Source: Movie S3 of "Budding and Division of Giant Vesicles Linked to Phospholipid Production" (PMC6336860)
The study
The authors make cell-free giant vesicles from two synthetic precursors, an alkyne amphiphile (LH) and a short alkyl azide (AH), plus a little cholesterol. A copper(I) catalyst can join LH and AH into a synthetic phospholipid. They film vesicles after adding catalyst and more precursors, and test what the vesicles do with enclosed macromolecules.

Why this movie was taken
It is part of the encapsulation test. The vesicle was prepared with lambda phage DNA (48 kb) inside, stained with SYBR Green I (green). The membrane carries 0.02 mol% TexasRed-DHPE (red dye). Vesicles were mixed with catalytic solution (copper(I) chloride, ascorbic acid) and fresh LH and AH/cholesterol. Single view that changes between phase contrast (grey) and fluorescence; 40x objective, 22-25 °C. The printed clock (h:min:s:frame) runs from about 13 to 38 min, counted from mixing; it may jump between clips. Scale bar 10 µm.

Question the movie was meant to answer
Where is the DNA signal in the vesicle after catalyst and precursors are added, and do its distribution and the vesicle's shape change over time?

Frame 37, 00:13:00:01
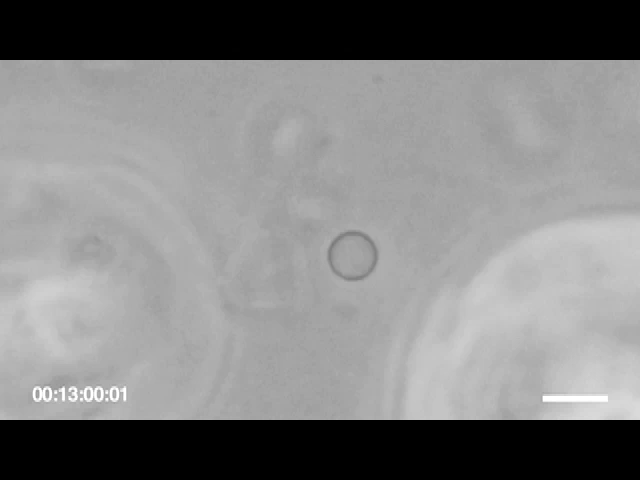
This is a cell-free model of a growing protocell: a giant vesicle whose amphiphile membrane encloses lambda DNA. Copper(I), kept reduced by ascorbic acid, can join the alkyne of LH to the azide of AH through a triazole, turning two precursors into a two-tailed phospholipid. Fresh precursors should enter the membrane and be converted there, so its area could grow without any enzyme. In other vesicles, area that grows faster than enclosed volume lets a sphere undulate, elongate, bud or divide. A 48 kb DNA is far too large and charged to cross an intact bilayer, so it should stay inside and follow any change of shape, unless the membrane ruptures or copper chemistry damages the DNA. The test is whether the SYBR Green I signal stays in the lumen, and how it is shared out if the vesicle remodels.

Thirteen minutes after mixing, the vesicle is a closed, smooth sphere about 7–8 µm across with a thin, even rim, so its membrane shows no obvious excess area, bud or internal vesicle. Much larger bodies, probably other vesicles or aggregates, lie out of focus nearby. Phase contrast shows the boundary but not the DNA, so its location is still unknown, and one frame cannot show whether phospholipid is forming.

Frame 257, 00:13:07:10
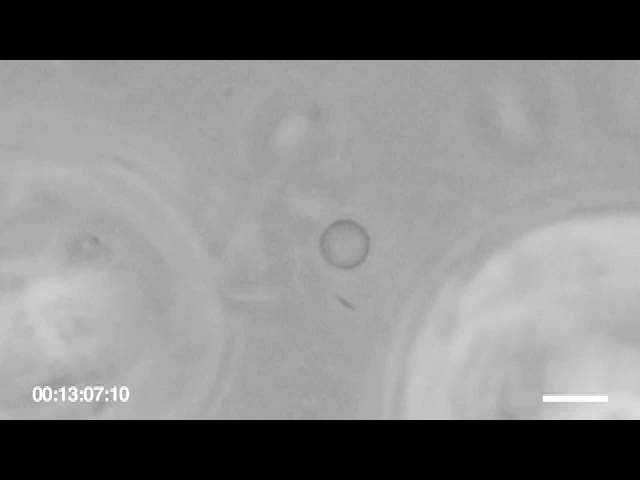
The vesicle stays a closed sphere of unchanged diameter over these seven seconds, with no undulation, bud or tube, so its membrane still shows no sign of area in excess of what is needed to enclose its volume. This does not argue against synthesis. Phospholipid formation and insertion are expected to change area over minutes, and a slow gain could not be detected in such a short interval. The rim softens slightly as the vesicle drifts a micrometre or two, which fits a small shift in focus better than a change in the bilayer.

A thin rod about 3 µm long comes into focus beside the vesicle and turns as it drifts, with a clear gap between them. It is probably a free amphiphile aggregate, a small tubular vesicle or a crystal; nothing here shows that it came from the vesicle or is feeding it. The DNA remains invisible in phase contrast, but the unbroken boundary gives no hint of rupture through which it could escape.

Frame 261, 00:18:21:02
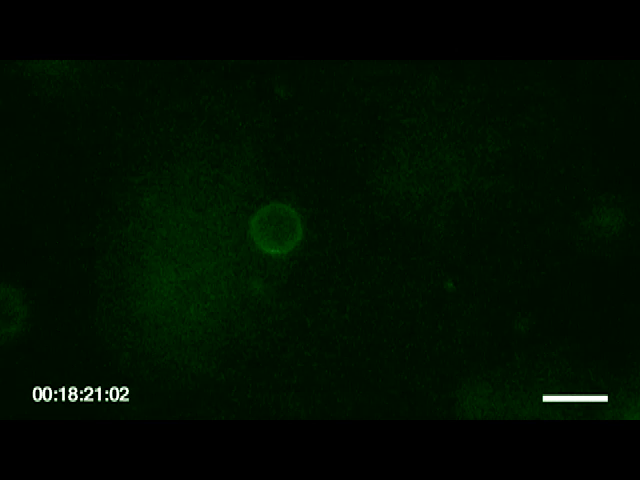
Five minutes on, the view switches to SYBR Green I, and the dye gathers mainly at the vesicle's boundary, with a much weaker signal across the interior. A lumen evenly filled with stained DNA should look brightest through its thick centre, so this ring means that most of the signal lies at or close to the membrane. That changes my earlier expectation of a signal spread through the lumen. Lambda DNA is probably adsorbed to the inner face of the bilayer, perhaps bridged by cations such as copper. SYBR Green I is itself cationic and fairly lipophilic, though, so dye in the membrane could give a similar ring, and the two leaflets cannot be told apart.

If this is the same vesicle, it remains a sphere about 8 µm across, with no bud or clear growth. Its slightly brighter lower edge could be a DNA-rich patch or just uneven focus. The hazy signal around it probably comes from out-of-focus vesicles, and shows no leak.

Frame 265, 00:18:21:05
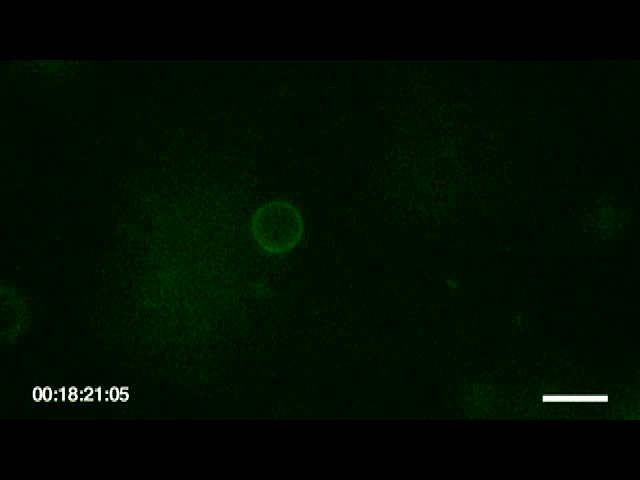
The vesicle does not measurably change over this fraction of a second: it stays a closed sphere of the same diameter, and the SYBR Green I signal stays at its boundary with a weak interior. The ring keeps its form as the vesicle drifts slightly, so the signal moves with the vesicle, as expected for dye or stained DNA held at the membrane. The lower arc stays about 1.4 times as bright as the rest of the rim, so a DNA-rich patch there remains possible, although tilt or uneven focus could do the same.

A neighbouring vesicle, partly in view, also has a brighter rim, so this arrangement is probably not peculiar to one vesicle. A small free particle nearby carries signal too. It could be amphiphile that has taken up dye or an aggregate holding DNA, so SYBR Green I alone still cannot prove that the ring is DNA. Any growth would need minutes to show.

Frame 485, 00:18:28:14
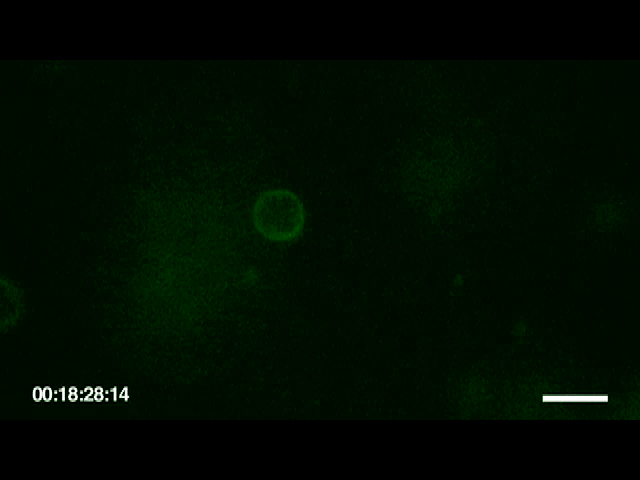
The vesicle keeps its SYBR Green I signal at the boundary for seven seconds while drifting about 2 µm, with no filling of the weak interior. Stained material therefore stays with the vesicle, and nothing suggests a leak, although the ring still cannot separate DNA on the membrane from dye within it.

The brighter lower arc lasts through the whole interval at about 1.3–1.5 times the median rim, and by the end its brightest point lies some 45° further round. Persistence rules out momentary noise. A patch of DNA or aggregate carried round as the vesicle turns would behave this way; so would a gradual tilt or an uneven, out-of-focus glow, and the single view cannot decide.

The outline, round at first, looks slightly squared at the end, while its width is unchanged. A tense sphere cannot flatten without stretching its bilayer or losing volume, so a real flattening would mean a little spare area, perhaps from inserted precursors or new phospholipid. The departure is close to the noise, so I treat it as a possible undulation, not evidence of growth.

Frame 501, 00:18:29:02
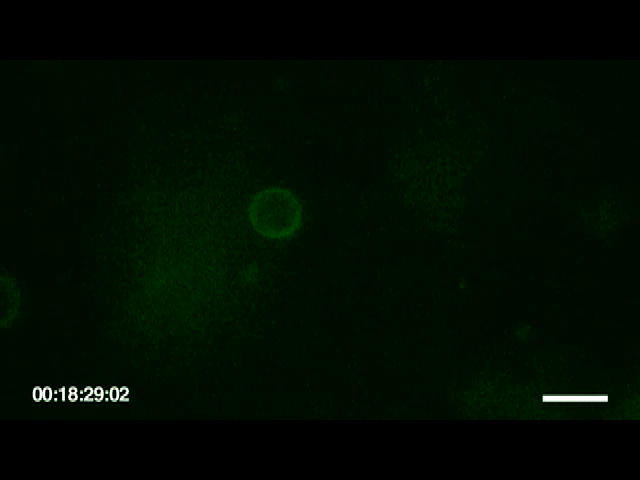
The vesicle is round again within about half a second, keeping its width near 8 µm, so the slightly squared outline in my last note was either a brief undulation or noise in a dim signal. Thermal bending of a membrane with a little spare area could come and go this fast. A single weak deformation near the noise cannot show that, so the case for new membrane area is weaker than I suggested.

SYBR Green I stays concentrated at the boundary, with the interior still weak, and the slightly softer rim fits a small focus shift better than stained material moving inward. The vesicle and its partly visible neighbour drift the same way by about half a micrometre, which points to fluid flow or stage movement. The lower edge is still slightly brighter, but whether it is a DNA-rich patch remains open. Nothing indicates leakage or growth, and growth would not be detectable over this interval.

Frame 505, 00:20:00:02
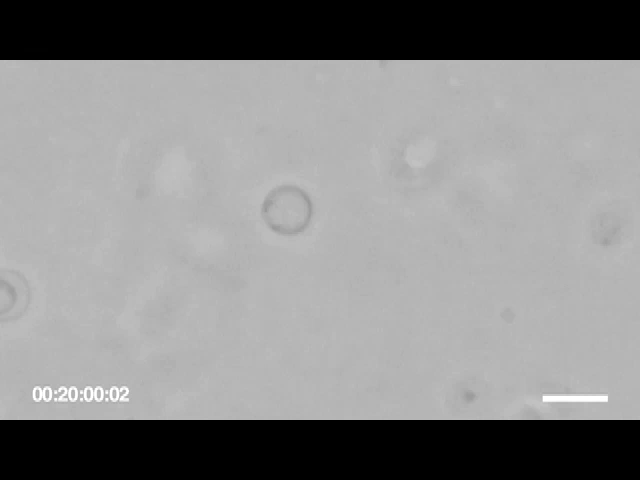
One stretch of the vesicle's membrane now differs from the rest. Back in phase contrast after 90 seconds, two dark bodies sit on one flank about 4 µm apart along the rim, and between them the rim is pale, with only about 60–70% of its usual contrast, where at 13 minutes it was fairly even all round. In two other vesicles of this study, a pale, thinner-looking stretch between two dark points is how a growing bud appears at its base, so this is probably an early bud site. Small aggregates lying on the membrane, with a bud or body out of focus above or below, could look similar. Nothing yet projects clearly beyond the sphere.

The main body is still a closed sphere of unchanged width, so any phospholipid made has not visibly enlarged it. A 5% gain in area would widen it by only about 0.2 µm, so slow growth remains possible, and phase contrast cannot locate the DNA.

The partly visible neighbour shows two concentric outlines. The inner one could be a nested vesicle or a defocus fringe, and nothing shows that it formed during the reaction.

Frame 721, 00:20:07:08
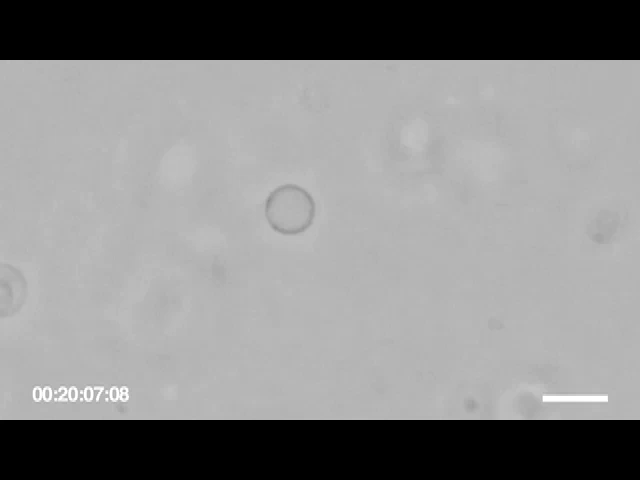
The pale stretch of membrane between the two dark bodies persists for seven seconds, holding at about 60–70% of the normal rim contrast whether the rim is sharp or soft. A passing focus change therefore does not explain it: this part of the membrane is lastingly different, as a thinner region or the base of a bud would be. The two bodies reach into the lumen when the rim is soft and shrink to short thickenings of the rim when it is sharp, but both stay in place. They are probably aggregates or folded membrane at the edges of the pale stretch, lying a little above or below the equator. DNA condensed there is possible but cannot be tested without SYBR Green I.

The vesicle otherwise stays a sphere of unchanged width, and no outward bulge is resolved. Phospholipid made in so short a time would add too little area to see.

The neighbour keeps an inner outline within its outer one through these focus changes, and that outline now looks less regular. This favours a real internal structure, such as a nested vesicle, over a defocus fringe.

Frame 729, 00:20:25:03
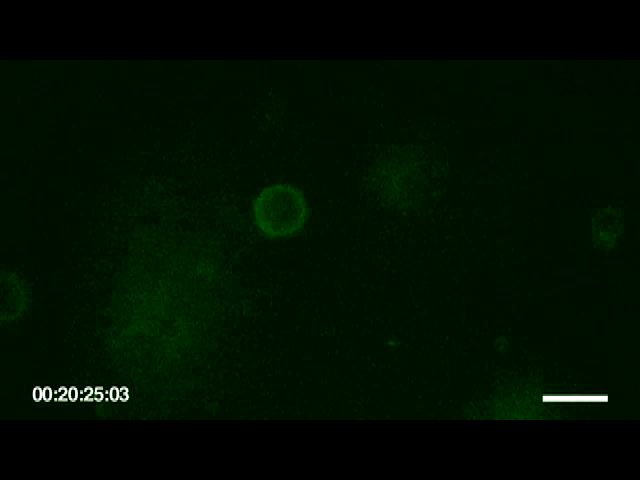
The vesicle still holds its SYBR Green I signal two minutes after the last fluorescence view, concentrated at the boundary with a weaker signal inside. Stained material has therefore neither escaped visibly nor gathered into the centre. The arrangement is stable over minutes, as expected for DNA adsorbed to the membrane, though dye in the bilayer would persist too. The main body remains a sphere, and its slightly wider fluorescent outline is within blur, so it is no evidence of growth.

The stain is uneven around the rim. It is strongest, about 1.4 times the median, close to where the lower of the two dark bodies sat 18 seconds earlier, and is slightly raised near the upper one, with the pale stretch between them a little weaker. Some of the dark material therefore probably takes up the dye, as an aggregate, folded membrane or condensed DNA would. No separate bright spot is resolved, so I cannot choose among these.

A small body off to the far side is also brightest near its lower end, where phase contrast showed a dense spot, so compact material can bind or take up the dye. The partly visible neighbour again has signal at its rim, but its inner outline is not clearly resolved.

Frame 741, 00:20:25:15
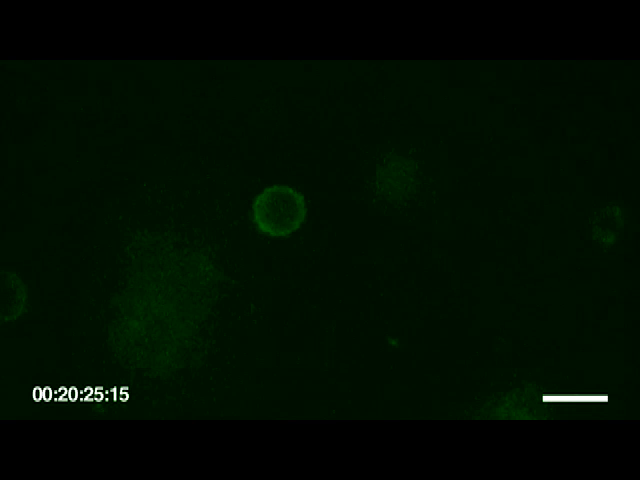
The vesicle does not measurably change in under half a second: it stays closed and of constant width, with SYBR Green I still concentrated at its boundary. The fine scalloping now seen on the outline is no larger than the noise and does not count as membrane undulation.

The signal drops in a single step shared by the vesicle, the hazy bodies and the body far from it, which points to a change in imaging or video encoding, not DNA loss. A leak would empty one vesicle, and bleaching would normally be more gradual.

The uneven staining survives the step: the arc near the lower dark body is still about 1.5 times the median rim, so it is not a product of the brighter frames. Material that binds the dye probably sits there.

The rim looks thinner but the weak interior signal persists. It need not come from the lumen: in widefield imaging, stained membrane above and below the focal plane also glows through the centre, so it is weak evidence for free DNA inside.

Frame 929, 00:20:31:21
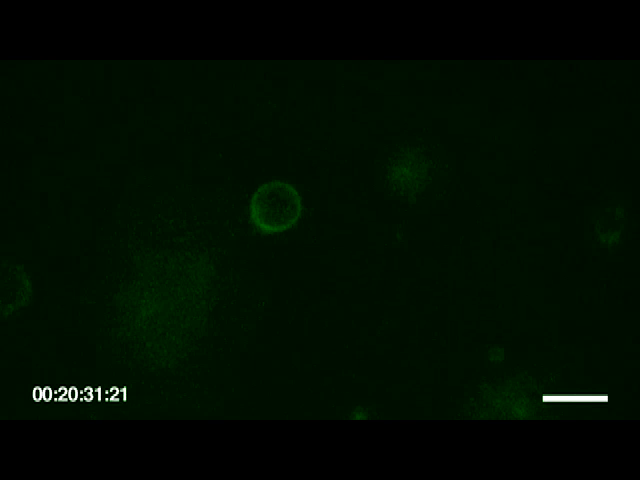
The vesicle shows its first outward bulge in SYBR Green I. A faint stained projection has hardly any signal at the start, strengthens about three seconds in and stays to the end, reaching roughly 1.5–2 µm beyond the rim. It lies on the flank where the pale stretch sat between two dark bodies in phase contrast. A bud growing from that stretch and carrying stained material would look like this. So would a small vesicle stuck there, and the sudden strengthening is too fast for synthesis, so the structure was probably already present and turned or focused into view.

Because the signal projects outside the sphere, uneven focus of the main rim is a poor explanation for it. The neighbouring arc of rim also brightens, to about 1.6–1.8 times the median, which may be the base of the projection or DNA-rich material there.

The main body keeps its width and its weak interior, with no stepwise loss, so stained material stays with it. The small far body briefly resolves into a ring with a dark centre and is probably a small vesicle; boundary staining looks common here, but still cannot separate adsorbed DNA from dye in the bilayer.

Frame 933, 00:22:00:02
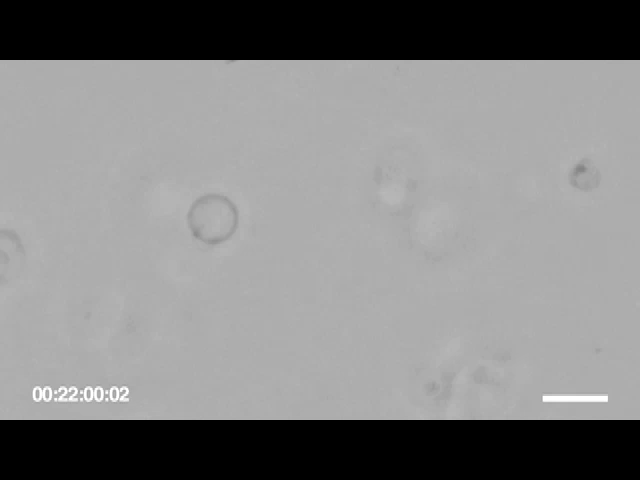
The vesicle now carries a faint bud-like outline: a thin curve projects about 1.6 µm beyond the rim, from between two dark points about 3.4 µm apart. The larger point reaches slightly into the lumen; the other thickens the rim. This repeats the earlier arrangement of two dark bodies with a pale stretch between, now with a projection, on the same side as the SYBR Green I bulge seen before the switch. The three views fit one structure, probably an early bud whose base is edged by aggregate or folded membrane. A small adhering vesicle, partly above or below the focal plane, remains possible. The match is not decisive, because the vesicle could have turned during the 90-second gap.

The main body remains a sphere of unchanged width, so any area added has gone into the projection or been matched by water entry.

The small far vesicle, if it is the same one, now carries its dense spot near the opposite end, so it has probably turned. The partly visible neighbour keeps its inner outline, further supporting a nested structure.

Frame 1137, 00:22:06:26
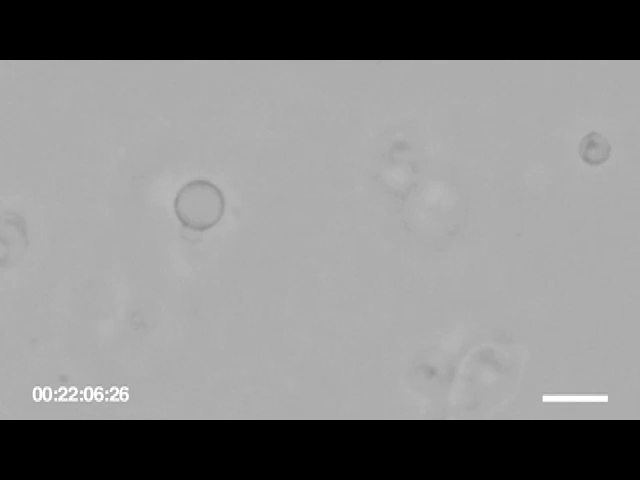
The vesicle keeps its bud-like projection through these seven seconds. The curved outline is visible for the first three, drops out of focus as the main rim sharpens, then returns more clearly at the same place, between the same two dark points. It is about 2.7–3 µm wide, and its tip moves from roughly 1.6 to 2 µm beyond the rim. That small advance is more likely tilt or focus than growth, given the time. Its return in register with the vesicle, while both drift about 3 µm, supports real attachment.

The projection's outline has only about a fifth of the main rim's contrast. In two other vesicles of this study, growing buds also have a much paler outline than their mother, so paleness does not argue against a bud; it suggests fewer bilayers. No neck is resolved, the outline's origin was not seen, and an adhering small vesicle is not excluded. The main body stays a sphere of constant width.

The small far vesicle keeps its dense spot near the upper end for most of the interval, then shows a clearer rim with dark material inside, so the spot is a lasting structure.

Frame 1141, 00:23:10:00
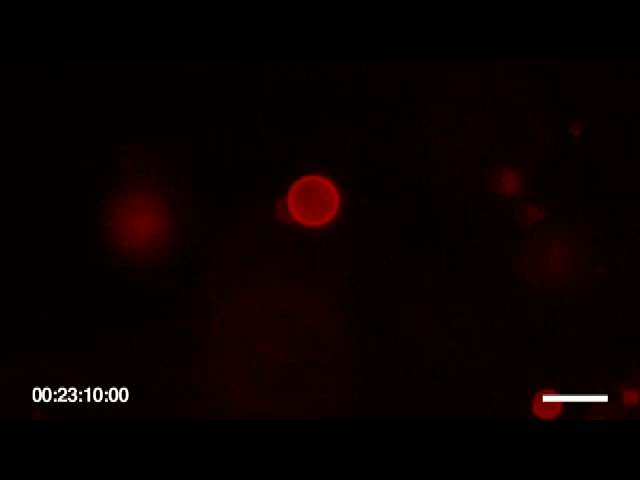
The vesicle now shows its membrane directly: TexasRed-DHPE, a lipid dye, forms a smooth, continuous, fairly even rim around a sphere of unchanged width (7.0 µm across the middle of the rim). The main body therefore shows no measurable growth.

A dimmer labelled body about 3 µm across projects some 2.6 µm from its flank. If this is the same vesicle, the projection stayed with it for a minute through a large drift and probably turned with it, so it is attached. Its dye shows that it is made of membrane, not bare crystal. It has about a quarter of the main body's signal for its size, much as its outline was paler in phase contrast. A mother with several bilayers that buds only its outer one would look like this, as would a bud diluted by new, unlabelled lipid or a thinner-walled vesicle stuck to the surface. No neck is resolved.

The membrane dye itself glows through the centre, at about 70% of the rim, confirming that the weaker SYBR Green I interior seen earlier need not be lumenal DNA. This view does not locate the DNA.

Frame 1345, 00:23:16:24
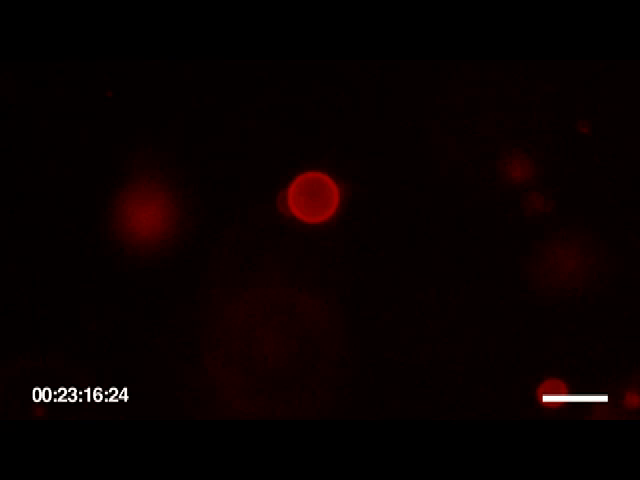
The companion stays on the vesicle's flank for seven seconds while both drift to and fro, which favours attachment over a chance overlap. TexasRed-DHPE gives it a thin curved rim with a dimmer centre, so it is probably a small membrane-bound compartment, not a solid aggregate. It projects slightly less by the end, about 2.3 µm, and sits slightly higher on the flank; the pair has probably tilted.

The companion stays at about a fifth to a quarter of the main body's signal. In a single fluid bilayer, labelled lipid typically spreads over a few micrometres within seconds, so a steady difference means that the two walls differ in bilayer number or are not joined. A bud drawn from the outer bilayer of a many-layered mother and a thin-walled adhering vesicle both fit, so the dimness does not choose between them. At the contact, the main rim is no brighter than elsewhere, although two complete walls seen one over the other should add; blur makes this weak support for a shared wall.

The main vesicle remains a smooth sphere of unchanged width, with no undulation, so it shows no spare area. The DNA is still not imaged here.

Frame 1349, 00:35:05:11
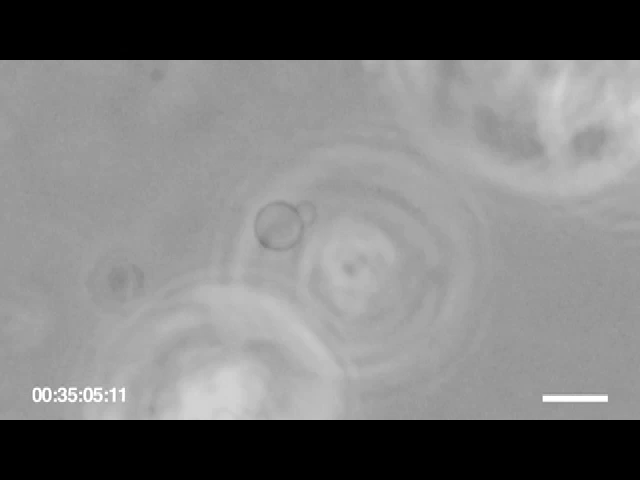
After a gap of almost 12 minutes, the vesicle is probably still paired with the same companion, now a clear, round compartment about 3.1 µm across that projects about 2.4 µm. Neither differs measurably from its size at 23 minutes, so any budding has stalled since then. The main sphere is still 7.0 µm across the middle of its rim, as at 13 minutes.

The main rim loses about half its contrast at part of the contact, and is thickened just beside it. A shared or thinned wall between a mother and bud would do this, though overlap with a slightly tilted companion might too. The companion's outline has about 40% of the main rim's contrast, still consistent with fewer bilayers.

The companion equals about 20% of the main vesicle's area and 9% of its volume. Budding it off at constant total volume would narrow the parent by about 0.2 µm. No narrowing is seen, but focus alone shifts the measured width by 0.1 µm, so budding cannot be excluded, and some water entry would hide it.

A dense patch lines the membrane opposite the companion. It could be aggregate, folded membrane or condensed DNA; phase contrast cannot tell.

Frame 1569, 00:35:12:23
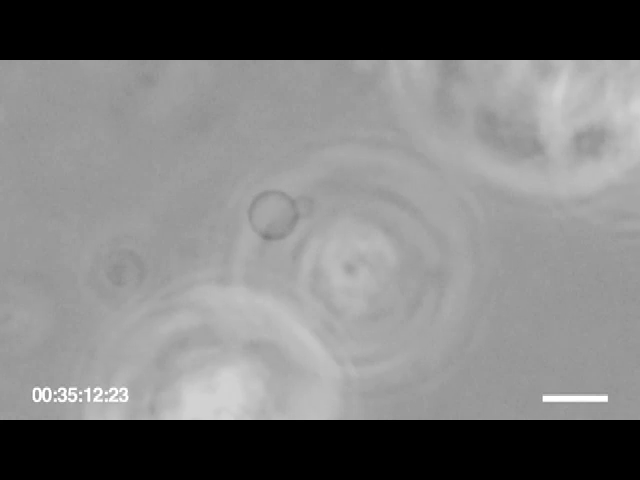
The vesicle and its companion stay touching for seven seconds while drifting together, so adhesion or a narrow neck still holds them, but no division or separation occurs. The main body remains a taut sphere about 7.5 µm wide and the companion stays round at about 3 µm, with no measurable growth or transfer of volume. The companion's rim fades late as the main rim darkens, which fits a focus difference between them rather than loss of membrane.

The dense patch shifts gradually along the main membrane, by roughly 25°, from the side opposite the companion to the bottom, while the companion moves slightly the other way round. A rigid pair turning in the image plane would keep their spacing, so the patch or companion has probably slid over a fluid membrane, or the pair has tilted. A companion joined by a neck could slide as well, so this does not rule out a bud. The patch's persistence through this movement supports material held at the membrane, but phase contrast still cannot identify it as DNA.

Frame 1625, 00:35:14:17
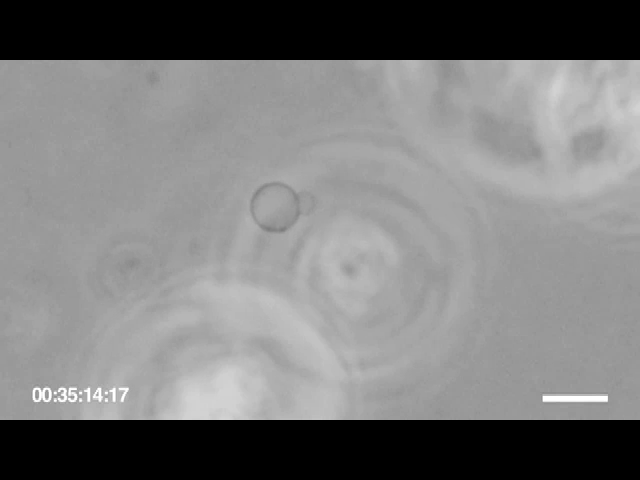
The vesicle and its companion stay in contact for another two seconds and drift together by about a micrometre, so the adhesion or narrow neck holds through the movement. The main body is still a taut sphere about 7.5 µm wide and the companion about 3 µm. Neither shows growth, constriction or separation, although synthesis could not be measured over so short a time.

The dense patch flattens from a blotch reaching into the lumen to a thin dark arc at the bottom of the rim. The main rim sharpens meanwhile and the small far vesicle blurs, so a focus change explains this better than material dispersing. The patch probably lies on membrane just above or below the equator, like the earlier irregularities. It and the companion also seem to come slightly closer around the rim, but tilt or focus could produce so small a shift, so my case for sliding over a fluid membrane remains tentative. The DNA is not visible here.

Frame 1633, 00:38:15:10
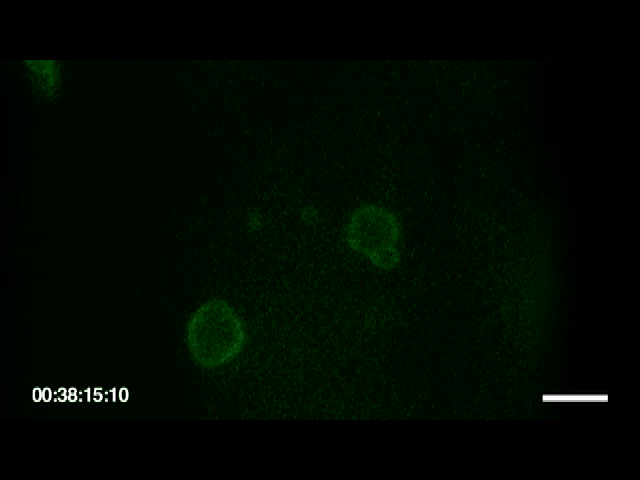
The companion also carries SYBR Green I: three minutes on, what is probably the same pair is still in contact, and both compartments have a stained rim around a dimmer interior. Stained material therefore remains with the main vesicle 38 minutes after mixing and is also present in or on the companion. If the companion is a bud, this is the pattern expected when DNA is shared with it; a separate vesicle from the same preparation could carry its own DNA.

The companion's staining nearly matches the main body's here, although its TexasRed-DHPE was only about a quarter as strong. Dye simply dissolved in the membrane should follow the amount of membrane, so the mismatch favours something else binding SYBR Green I, most likely DNA. The two dyes were seen 15 minutes apart and the pair is slightly out of focus now, so I hold this only moderately.

The main body shows no growth, and the companion's apparent 4 µm is within blur of its earlier 3 µm. No bright spot clearly matches the dense patch, which weakens condensed DNA as its identity. A larger, slightly oval vesicle nearby also has a stained rim, so boundary staining is general, but its origin is unknown.

